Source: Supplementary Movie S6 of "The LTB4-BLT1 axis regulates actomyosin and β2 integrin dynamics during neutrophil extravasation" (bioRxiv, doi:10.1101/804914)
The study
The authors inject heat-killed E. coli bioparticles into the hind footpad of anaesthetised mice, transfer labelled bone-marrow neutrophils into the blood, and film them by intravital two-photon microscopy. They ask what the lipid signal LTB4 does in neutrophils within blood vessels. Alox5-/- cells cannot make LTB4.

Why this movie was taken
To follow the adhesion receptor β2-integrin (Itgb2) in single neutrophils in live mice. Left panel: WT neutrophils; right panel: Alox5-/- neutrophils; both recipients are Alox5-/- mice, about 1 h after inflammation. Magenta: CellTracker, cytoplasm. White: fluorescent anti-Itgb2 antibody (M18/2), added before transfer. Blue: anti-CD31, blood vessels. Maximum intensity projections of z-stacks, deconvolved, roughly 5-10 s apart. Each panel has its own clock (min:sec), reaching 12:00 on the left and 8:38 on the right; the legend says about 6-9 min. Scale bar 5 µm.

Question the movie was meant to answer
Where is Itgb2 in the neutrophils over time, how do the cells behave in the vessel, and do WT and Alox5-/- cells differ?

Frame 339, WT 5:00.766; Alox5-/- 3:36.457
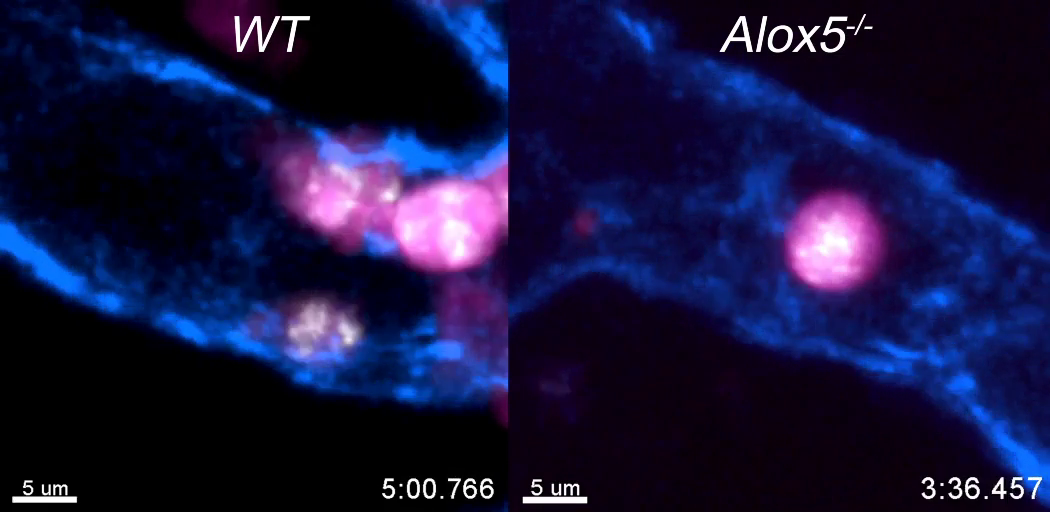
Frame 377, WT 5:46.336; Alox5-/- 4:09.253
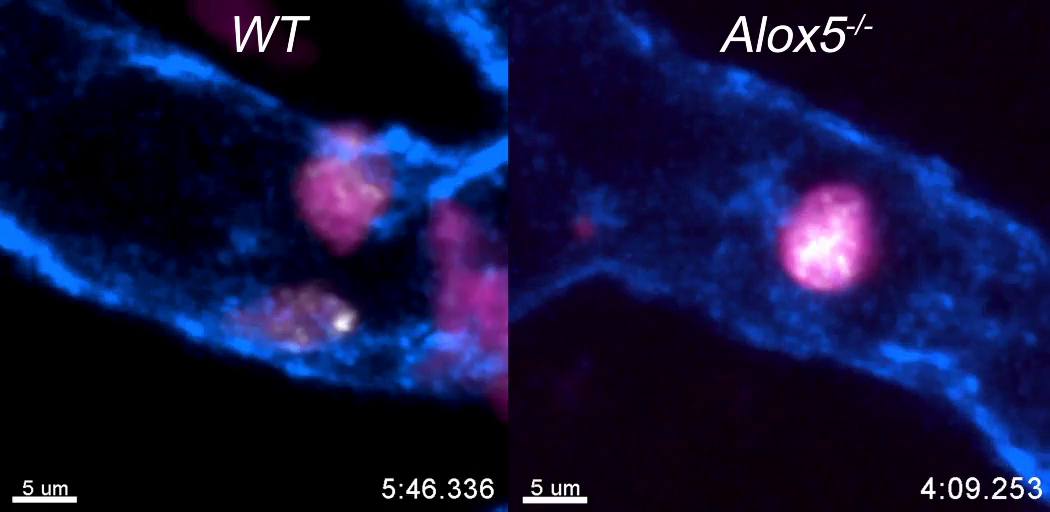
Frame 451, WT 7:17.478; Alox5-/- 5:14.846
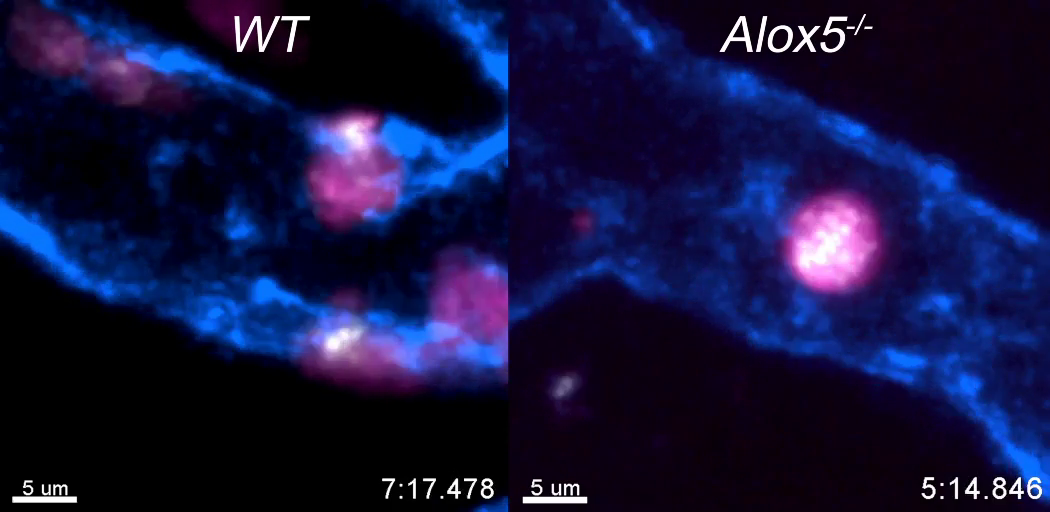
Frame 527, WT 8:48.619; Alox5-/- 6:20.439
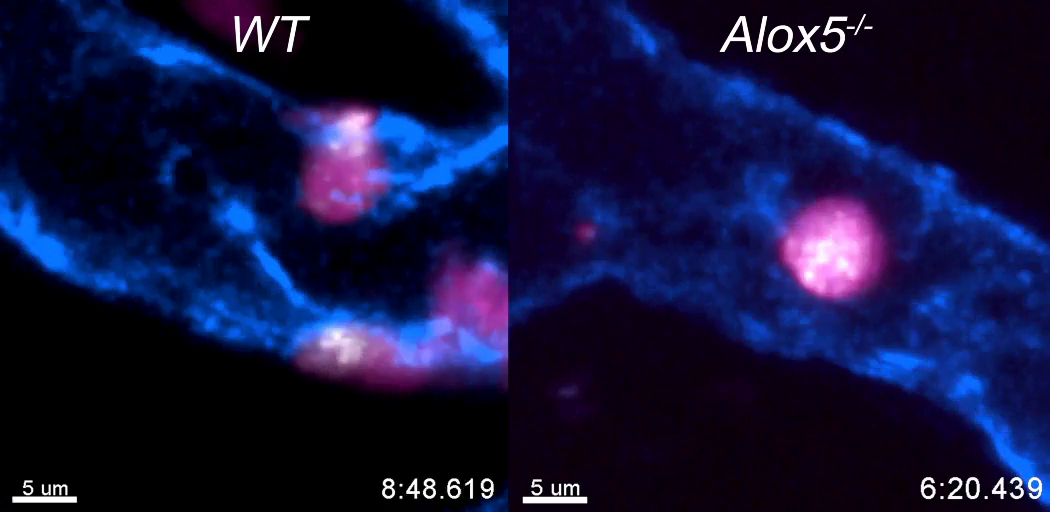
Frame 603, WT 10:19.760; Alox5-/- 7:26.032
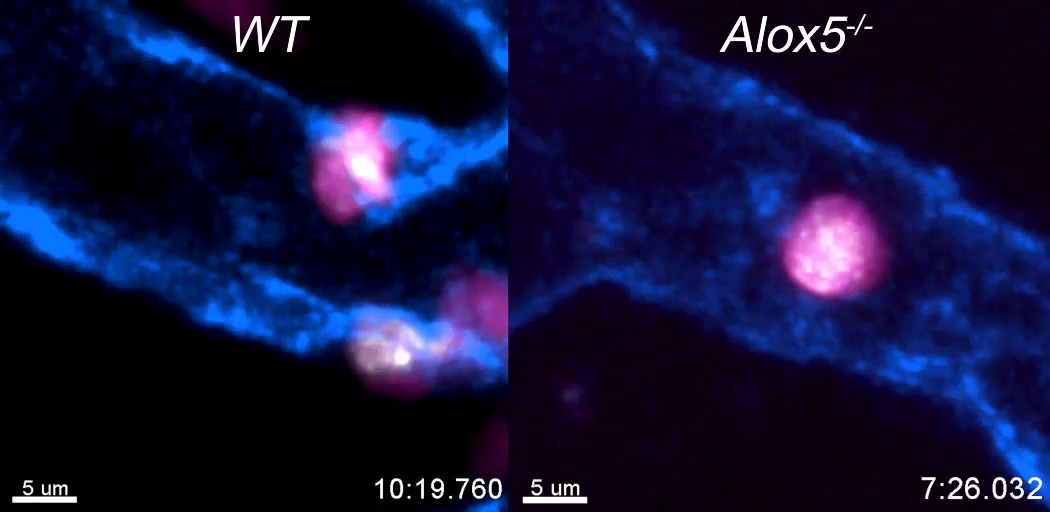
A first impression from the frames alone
Cytoplasm appears to cross the endothelium first and quickly, while Itgb2 stays concentrated at the crossing point until last. Seen: at 6:31 the cell is a round luminal body with Itgb2 spots around its rim. At 6:50 only a small, very Itgb2-rich luminal knob remains, while CellTracker lies at or beyond the CD31 wall. At 7:08-8:12 a compact Itgb2 cluster stays at the wall line. The ratio of receptor to cytoplasm therefore rises steeply in the part left behind. Inference: Itgb2 is retained at the crossing neck or collected in a trailing uropod. Most of the transfer takes about 20-30 s, which is fast, since diapedesis is usually described in minutes. Faint CellTracker may already lie under the wall at 6:31, so the crossing could have begun earlier, or another cell may be there.

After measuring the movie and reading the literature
Adhesion receptor lags the cell leaving the vessel
In one filmed mouse white blood cell, most of the body squeezed under the vessel lining in about half a minute while most of its detected β2-integrin label was still on the blood side, and the label followed some 17 seconds later, much as the source paper's own model draws it.

The tests that would settle this cannot be run here: no z-slices, no second crossing cell with Itgb2, no basement-membrane label. What follows is one cell, one of two wall-engaged WT cells in the movie; the other holds Itgb2 on its wall side.

A neutrophil arrested on the lower wall rounds up in the lumen by about 6:13 and then leaves the lumen. A new patch of cytoplasmic dye appears directly beneath it, joined by a waist through the CD31 band. Between 6:13 and 6:50 the luminal share of dye falls from 0.97 to 0.19. The luminal share of detected Itgb2 is 0.95 at 6:41, 0.76 at 6:50 and 0.03 at 6:59. The half-times differ by about 17 s, two acquisitions, and the order up to 6:50 survives other wall lines and colour unmixing. At the same time the CD31 edge moves inward by about 3 µm at that spot while the flanks are almost still. The cell therefore most likely passed under the endothelium.

Several measurements limit this. Detected Itgb2 fell by about a third by 6:41 without appearing outside; the upper cell dimmed too, so part may be frame-wide. Dye total rises from 6:50, so a neighbour may contribute later. After 6:59 the order reverses at the main wall line, and a small receptor-poor knob stays luminal until about 7:40, so Itgb2 is not last and full passage takes 80-90 s. A shrinking knob raises surface per volume, which may explain most of the ratio increase there. Later wall drift means only the early CD31 change is local.

Before 6:50 Itgb2 fills the luminal knob, which favours collection at the rear over retention at the neck; a brief neck stage afterwards is possible. Uropod identity, any holding role for Itgb2, and any dependence on LTB4 are untested. One myosin IIA cell in Movie S5 also has a bright rear, which is an analogy only.

The idea is already in the source paper: the text says Itgb2 moves to the back during extravasation, and Fig. S4 draws it at the neck and then at the rear at the wall. Hyun 2019 shows related polarity for LFA-1 and Mac-1. What remains is a timing from one cell. A side result is that the Fig. 3D panel stamped 7:17 shows this cell as it looks in the movie at about 6:23-6:32, so the clocks disagree.

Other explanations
1. Retention at the crossing neck: 15% as main cause; a late neck stage may coexist. For: the authors' model draws Itgb2 at the neck; the label is compact beside CD31 from 6:50. Against: at 6:32-6:41 Itgb2 fills the knob, and later a luminal knob poor in Itgb2 lies behind the cluster, which also speaks against a simple rear cap.
2. Another Itgb2-poor cell supplies the outer CT: 5% for all, more for part. For: pool at x>420; window plus right strip rises 390 to 512 to 608 units (6:13, 6:50, 7:27). Against: patch arises under the knob as luminal CT falls; total about constant to 6:41.
3. Sliding round the curved wall without crossing: 5%. Against: early CD31 loss and edge shift occur only at the cell. Untested in z.
4. Geometry: the shrinking knob (3464 to 1846 px) predicts about 1.37-fold more surface per volume (inference); observed 1.64-fold. Most of the rise in the knob may be geometric; the Itgb2-poor outer body is not.
5. Label loss, display or bleed-through. Part of the Itgb2 drop by 6:41 may be dimming (also in the upper cell). It does not by itself place label back at the outer side by 6:59. In the one Alox5-/- cell the vertical offset stays 2-6 px, but the horizontal offset varies from -2 to -15 px, so that control is not perfectly still.

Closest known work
Nearest: the source preprint 10.1101/804914 (opened), text and Fig. S4 as above. Left as new: a time for one cell only.
PMC6456621, Hyun 2019 (opened): high-affinity LFA-1 at the trailing edge during elongation; Mac-1 signal high in the body within the endothelium and lower in the leading edge outside; calls endothelial penetration a rapid stage. Differs: fMLP, endogenous fusions, LFA-1 uniform across the wall.
PMC10431918, Andreata 2023 (opened): closed β2-integrin with CD31 at the uropod. Differs: in vitro localisation, later detachment step.
PMC13694715 (opened, passages): uropod de-adhesion; no Itgb2 time course in the passages read.
PMC8437435, PMC11196655 (opened): no matching integrin time course in the passages returned; the second returned only its header.
Hyun 2012 and Shaw 2004 (memory only) could not be opened with the ids tried.

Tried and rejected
Pre-existing cell as the whole source of outer CT; early bulk wall drift (flanks still until about 7:00, though they drift later); wall-line and unmixing choice up to 6:50; pure neck retention; Itgb2 repeat in S3, S5, S9 (not testable). Speed as a novelty: rejected, since Hyun 2019 calls this stage rapid.

